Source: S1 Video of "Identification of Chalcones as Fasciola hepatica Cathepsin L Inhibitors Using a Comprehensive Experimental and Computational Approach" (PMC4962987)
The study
The authors test synthetic flavonoid compounds against cathepsin L cysteine proteases of the liver fluke Fasciola hepatica, and examine what one compound, C34, does to newly excysted juveniles (NEJ) kept in culture.

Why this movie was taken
It is the control for the culture experiment. NEJ were excysted in vitro from metacercariae, split into groups of around 20 per well and kept in modified Basch's medium at 37°C and 5% CO2. Control groups received 0.5% DMSO and no C34; medium was changed twice a week. This group had been cultured for 10 days. It is a single light-microscope view recorded with a DINO-EYE eyepiece camera; no stain or fluorescent marker is described, so the orange colour reports nothing specific. The methods say each well was recorded for one minute a day, but the length and frame interval of this clip are not stated. Many of the file's frames are repeats. No clock or scale bar is visible in the frames shown.

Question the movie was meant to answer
What do the control juveniles look like, and how much, if at all, do they move at this point in culture?

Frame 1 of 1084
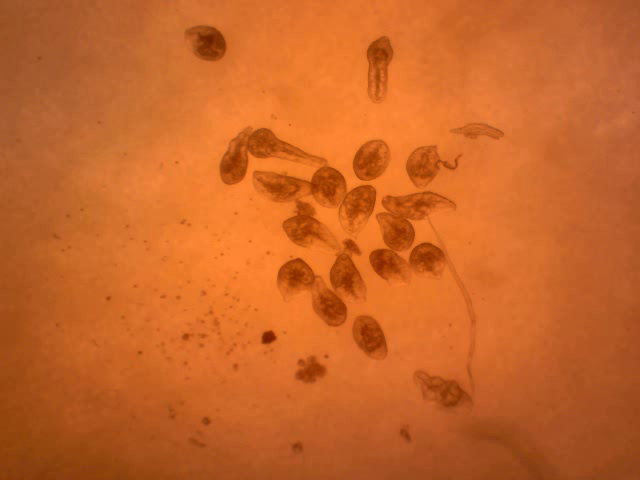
These are newly excysted juveniles of *Fasciola hepatica*, the stage that in a host leaves its cyst in the gut and burrows through the intestinal wall toward the liver. Each is a soft-bodied flatworm, with a living syncytial tegument over circular, longitudinal and diagonal muscle, two suckers and a blind, forked gut. Circular muscle squeezes the body long and thin and longitudinal muscle shortens it, so a worm's outline roughly reports which is contracting. In other work, juvenile gut cells secrete cathepsin L and B proteases used in invasion (PMC8698070) and feeding, and C34 is being tested against the cathepsin L enzymes. These worms received only DMSO, so they set the baseline for form and movement after 10 days.

Nineteen juveniles, most of them clustered, are in very different postures: some rounded, some teardrop-shaped, a few drawn out into a narrow extension from a swollen body. That variety suggests muscles caught at different stages of contraction, though one frame cannot show motion. Outlines are mostly smooth and continuous, with no obvious tegument rupture at this resolution. The dark, mottled interior is probably gut and its contents, and paired dark bands in one elongated worm may be caeca. A pale, crumpled body lying apart could be a dead worm or an empty cyst wall.

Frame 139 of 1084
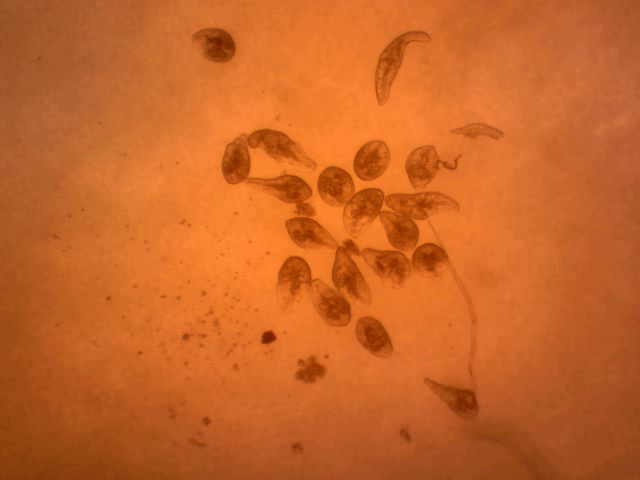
The control juveniles are alive and moving: the differing postures are stages in repeated muscle cycles. One worm at the cluster's edge changes from a bulb with a long, narrow extension to a fuller spindle, gathers into a near-sphere with a short stalk, then lengthens again. Its neighbours also stretch, bend and shorten, while the isolated elongated worm shortens and then reaches out with a curved end. Antagonistic circular and longitudinal muscles probably shift a nearly constant volume of tissue and fluid along the body, with uneven contraction bending it.

Travel is slight. Such probing would help a juvenile push through host tissue, but here suckers may lack sustained grip; small shared shifts of worms are probably fluid movement, not crawling. Activity varies: a central oval worm and the one beside the curled thread barely change, which does not prove death. The folded body by the long fibre unfolds into a taper, so it is a living worm; the separate pale body stays unchanged, consistent with remains or an empty cyst wall.

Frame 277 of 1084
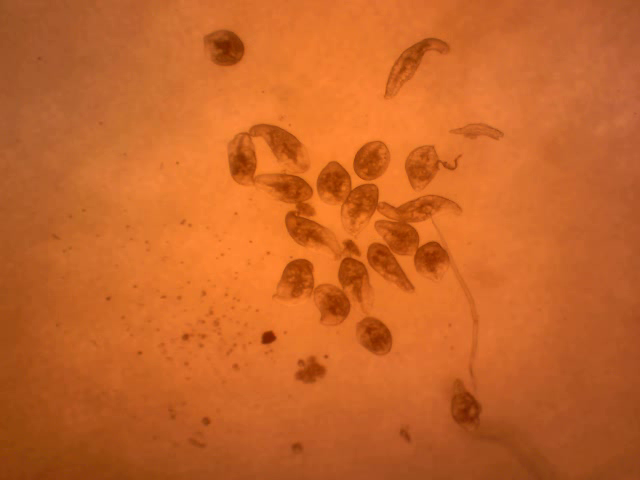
The juveniles keep cycling between lengthening and shortening, each on its own schedule. At the cluster's outer edge, one long worm gathers its tissue into a bulb with a narrow neck, draws the neck in until it is nearly round, then stretches back into an arch. Its immediate neighbour is drawn out while that worm is round, and shortens as it re-extends. This opposite timing argues against a shared current reshaping them; each worm's own nervous system probably drives its muscles.

The worm at the top of the long fibre and the isolated elongated worm also shorten, then reach out again. Another in the lower cluster rounds up, then becomes slender and reorients. The worm at the fibre's far end retracts its taper and turns. Reversible shape change shows working muscle, and there is still little net travel. The central oval worm and the one by the curled thread remain essentially unchanged, so activity is not uniform even without C34.

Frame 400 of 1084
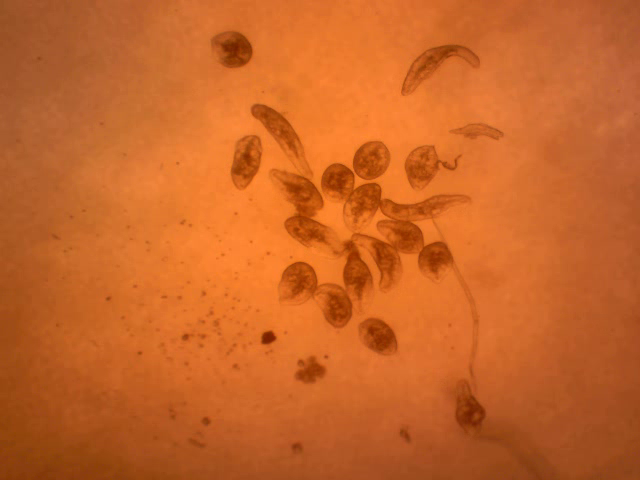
The most active juveniles repeat the contraction cycle while neighbours hold one posture for longer, so activity differs in pace as well as timing. The long worm at the cluster's outer edge twice gathers its dark contents into a bulb at its outer end, leaving a narrow stalk toward the cluster, and finishes stretched thin. Circular muscle is probably tightening along the stalk and pushing tissue and gut contents into a relaxed end. Its inner neighbour lengthens, swells at one end and then shortens.

The worm at the top of the fibre and the isolated elongated worm shorten and re-extend, while the one at the fibre's far end does the reverse. A lower-cluster worm briefly hooks one end sideways, probably by one-sided longitudinal contraction. The isolated worm ends about a quarter of its stretched length from where it began, roughly three times as far as the outlying round worm, which only drifts, while settled debris stays put. Its own contractions therefore probably add to a slow drift and may be carrying it forward. The worm by the curled thread and the quiet oval worm still barely change.

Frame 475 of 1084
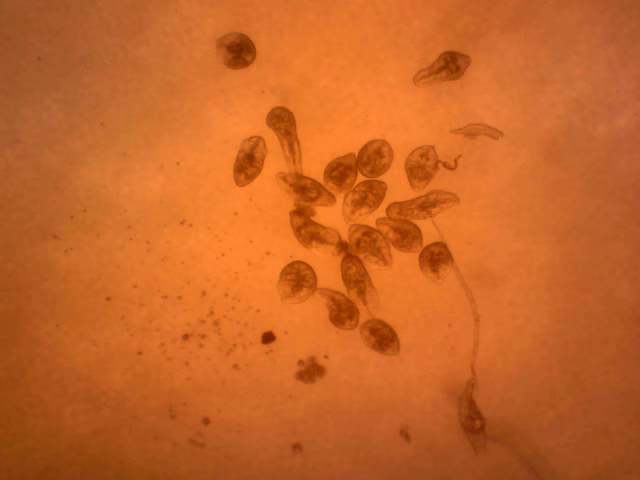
Shortening in these juveniles starts at one end and spreads along the body. Both the outer-edge worm and the worm at the top of the fibre first swell into a bulb at one end, then draw in the remaining stalk, become compact and re-extend. Longitudinal muscle probably contracts in the bulb first while circular muscle still holds the stalk narrow, so the earlier idea of circular squeezing alone may be incomplete.

The outer-edge worm completes this cycle and begins another bulb at the same outer end, while the fibre worm has only re-extended. Their similar start was therefore probably coincidental. The inner neighbour again lengthens as the outer worm shortens, then contracts.

The isolated worm forms a bulb more slowly and holds it. A curved worm in the lower cluster straightens, then becomes short and broad, and the worm at the fibre's far end stretches into a spindle. The worm by the curled thread remains still.

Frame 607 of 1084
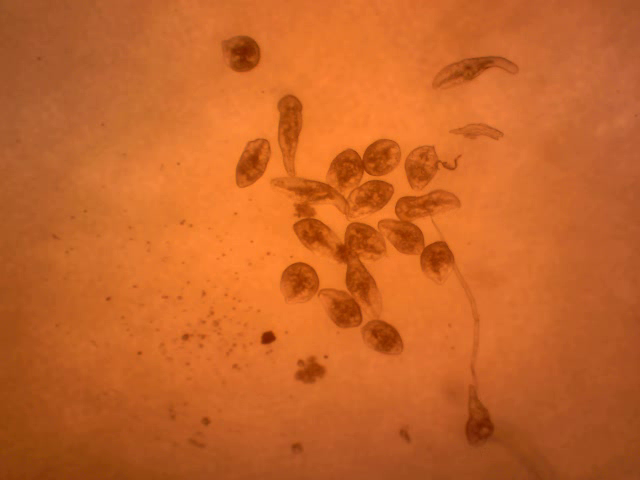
The most active juveniles run a repeating, polarised contraction wave, and re-extension appears to start at the end that swelled first. The outer-edge worm completes two cycles: a bulb at its outer end, then a compact body with its bulk nearer the cluster and the outer tip already tapering, then a long cylinder. The worm at the top of the fibre follows the same order once, and the isolated worm again swells at its same end before shortening and reaching out. Longitudinal contraction probably sweeps along the body, with circular muscle narrowing the end behind it, much like peristalsis.

The isolated worm ends about a quarter of its stretched length further toward its swelling end, several times the drift of the round worm, so this cycle probably moves it; the others travel little. The outer-edge worm and its inner neighbour are now long together twice, so their timing is not fixed. The outer-edge worm's other neighbour, active earlier, has settled into a smooth oval and stays so. The worm beside the quiet oval one pushes out a blunt, narrow end, then withdraws it. The fibre's far-end worm gathers, stretches and gathers again. The worm by the curled thread stays still.

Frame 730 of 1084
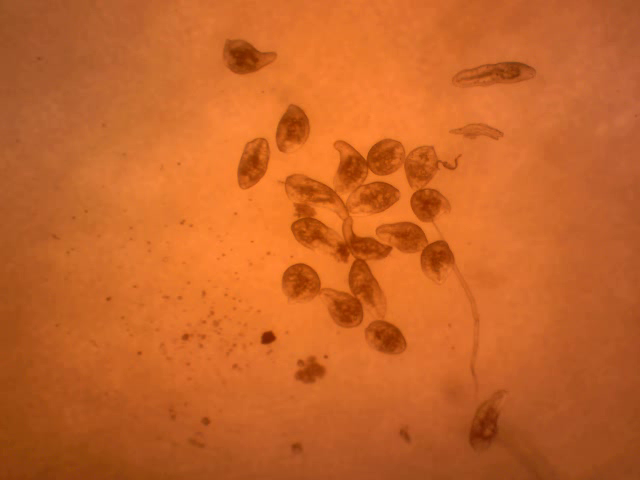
The contraction wave carries one juvenile forward well beyond the drift. The isolated worm swells at its usual end, keeps its narrow tail nearly in place, then draws the tail up and reaches out again. Back in the same stretched posture, it has advanced by roughly a fifth of its length toward the swollen end, while the pale body beside it stays put and the still-round outlying worm drifts by only a small fraction of that. The swollen end, probably the head, may grip briefly with a sucker.

Rounded juveniles can also restart: the outlying round worm slowly pushes out a narrow end, and a compact one in the upper cluster extends a bent tip. A central worm extends a curved neck, withdraws it and extends it again. The outer-edge worm completes a cycle and shortens again, but the worm at the top of the fibre only hooks its tip and stays compact, so full re-extension is not automatic. The worm by the curled thread remains still.

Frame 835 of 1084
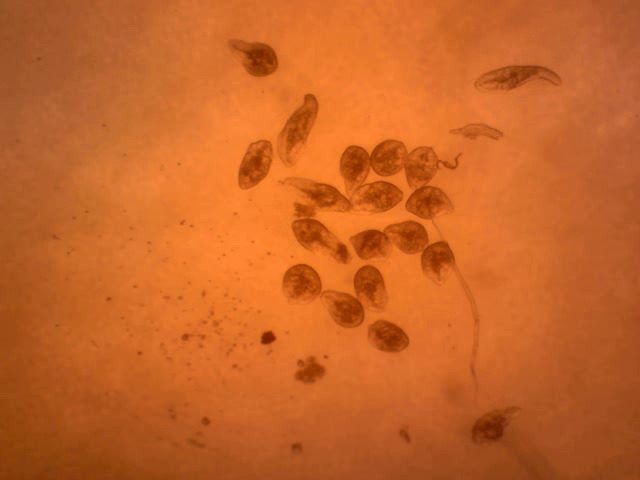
A wave of contraction becomes travel only when one end holds its place. The isolated worm stretches, swells at its leading end, then draws up its tail; the leading end gives back about a third of the shortening and the tail makes up the rest. The tail then stays nearly put as the tip reaches out, gaining roughly a fifth of the worm's stretched length. Repeated steps in one direction point to crawling, probably with suckers or local friction as brakes; in other trematodes the body wall in front of the ventral sucker is more muscular and does leech-like crawling (PMC4571110). The outer-edge worm runs the same cycle, but its swollen tip retreats and it re-extends almost where it began: its muscles work, but traction probably fails.

The upper-cluster worm turns its bent tip into a bulb with a narrow tail, and the outlying worm's thin end swells as its other end narrows. An extended end can therefore become the next swelling. The central worm withdraws its curved neck and rounds up, while the fibre's far-end worm gathers, reaches out and turns. The top-of-fibre worm stays compact, and the worm by the curled thread stays still.

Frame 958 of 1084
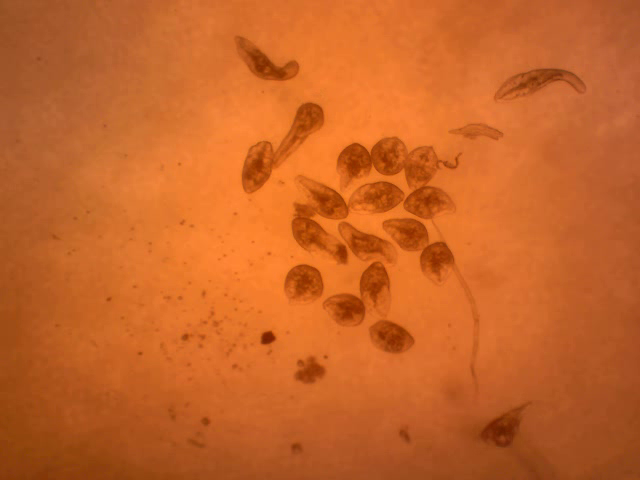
The travelling juvenile steps forward again, so crawling is now the best explanation for most of its displacement. Its leading end swells and slips back by about a third of the shortening, the tail draws up behind it, and then the tail stays put while the tip reaches out, gaining about another fifth of a body length. The pale body beside it stays in place. Suckers are probably the brake, though none can be resolved in this worm.

The outlying worm holds its bulb and stalk for most of the interval, then quickly extends the swollen end into a hook while its narrow end barely moves. Its muscles can evidently hold a posture and then release it, so a motionless worm need not be failing. The upper-cluster worm lengthens and rebuilds its bulb at the same end. The outer-edge worm finishes a cycle and starts another without progress, the central worm puts out its neck twice, and the fibre's far-end worm stretches and gathers. The top-of-fibre worm stays compact, and the worm by the curled thread stays still.

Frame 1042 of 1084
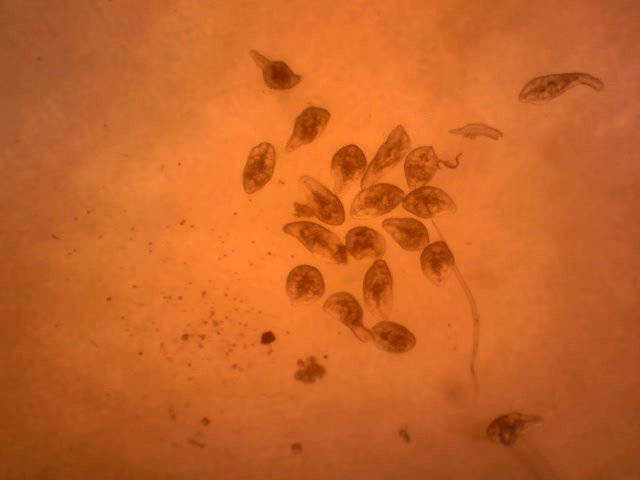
Rest and activity are interchangeable states in these controls. The oval juvenile next to the worm by the curled thread, which had barely changed since the first frame, stays nearly round until about frame 1010, then within about 30 frames draws out into a long spindle. A compact lower-cluster worm also pushes out a narrow end against its neighbour. The circular muscles of both probably regain the upper hand after a period of longitudinal tone, so a rounded or still worm is not necessarily damaged; other workers call cultured juveniles dead only if they are both motionless and heavily granulated (PMC5021332).

The outlying worm swells and then re-extends its hook with its narrow end still in place; only on the next swelling does it draw that end in. The first swelling therefore need not commit it to the whole wave, which suggests nervous control over how far contraction spreads.

The isolated worm takes another step in the same direction, gaining about a fifth of its length. The outer-edge worm cycles and shortens again without progress, the central worm extends and rounds up, and the worm by the curled thread remains still.

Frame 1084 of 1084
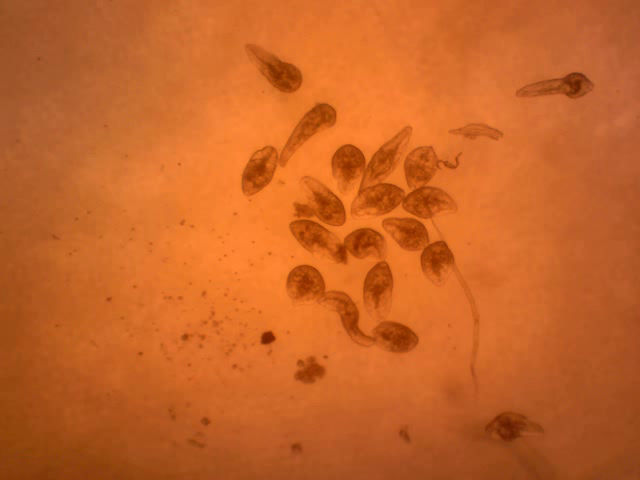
The juveniles end the clip as they began it, cycling their body-wall muscles, so these controls can still produce strong, repeated contractions at day 10. The isolated worm stretches, then swells at its usual leading end. That end slips back only slightly while the thin tail stays in place, so this looks like the start of another step, although the clip ends before the tail follows.

The outer-edge worm lengthens and swells again at its outer end, and the outlying worm swells with its narrow end still extended. The upper-cluster spindle is out of phase: it forms a bulb at its inner end and has stretched out again by the time the other three are swelling, which fits separate nervous control better than a shared trigger. A lower-cluster worm straightens its rounded end into a thin S that reaches its neighbour.

The top-of-fibre worm stays compact, the outer-edge worm's once-active neighbour stays oval, and the worm by the curled thread never clearly moves. Uneven activity therefore belongs to the control baseline, against which any effect of C34 must be judged.

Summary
Juvenile flukes move by working circular and longitudinal body-wall muscles against a soft, nearly constant volume, which lengthens, swells, bends or shortens them. In these controls the cycle ran throughout (frames 1–1084; real time is unknown). Active worms ran a polarised wave: one end swelled, the narrow remainder was drawn up, and the swollen end reached out again.

The isolated worm turned this wave into apparent crawling: nine full cycles, about one per 110 frames, with a tenth beginning by 1084. From about frame 277 it outpaced the drift clearly, gaining roughly a fifth of its stretched length per cycle. The outer-edge worm cycled faster, about every 80 frames, with little progress, probably for lack of grip. Activity changed hands: the outlying round worm restarted (from about frame 690) and the quiet oval worm did so near frame 1015, while the outer-edge worm's neighbour settled into an oval (by about 400) and the top-of-fibre worm stayed compact (from about 710). The worm by the curled thread never clearly moved. Several still worms also drifted in the crawler's direction while debris stayed fixed.

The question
The control juveniles look mostly intact, with smooth outlines and dark, mottled interiors, in shapes from round to long and bent. Many move strongly by repeated contraction, some slowly or intermittently, and at least one not visibly. Most travel little; the isolated worm ends roughly two stretched body lengths from its start, of which drift probably explains no more than about a third. Other workers describe the same range in juveniles: contraction on the spot, forward locomotion and stillness (PMC13722327).

The movie answers the qualitative question clearly: frames 400, 607, 958 and 1084 show the changing postures and the isolated worm's advance. It answers "how much" only partly, because contraction rate and speed need a time base and scale. By itself it cannot show any effect of C34 or of DMSO. The paper's clip of juveniles after 7 days in 50 μM C34 shows slow drift but very little shape change; it is a different group on a different day.

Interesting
1. Similar waves carry the isolated worm forward but not the outer-edge worm, which ends about half a stretched length away, no more than drift could explain, and turned. Muscle activity and traction may therefore be separable, with sucker grip the likely difference. I am sure of the contrast, but not of the cause. Higher-magnification side views and surfaces of different adhesiveness would test it.

2. The oval worm held still for about 1,010 frames and then became a spindle in about 30, while once-active worms fell still, and the outlying worm's first swelling did not spread along its body (by frame 1042). This could mean nervous gating of rest and of wave spread. I am sure of the starts and stops, moderately sure of nervous control. Longer timed recordings with serotonergic or cholinergic drugs would test it. A short clip can miscount resting worms as dead.

3. The worm by the curled thread stays fixed while several neighbours drift. It may be attached, tethered by the thread, or dead and stuck; the thread could be debris or expelled material. I am confident only that it stays put. Gentle flow or touch, a viability dye, and closer imaging of the thread would distinguish these.

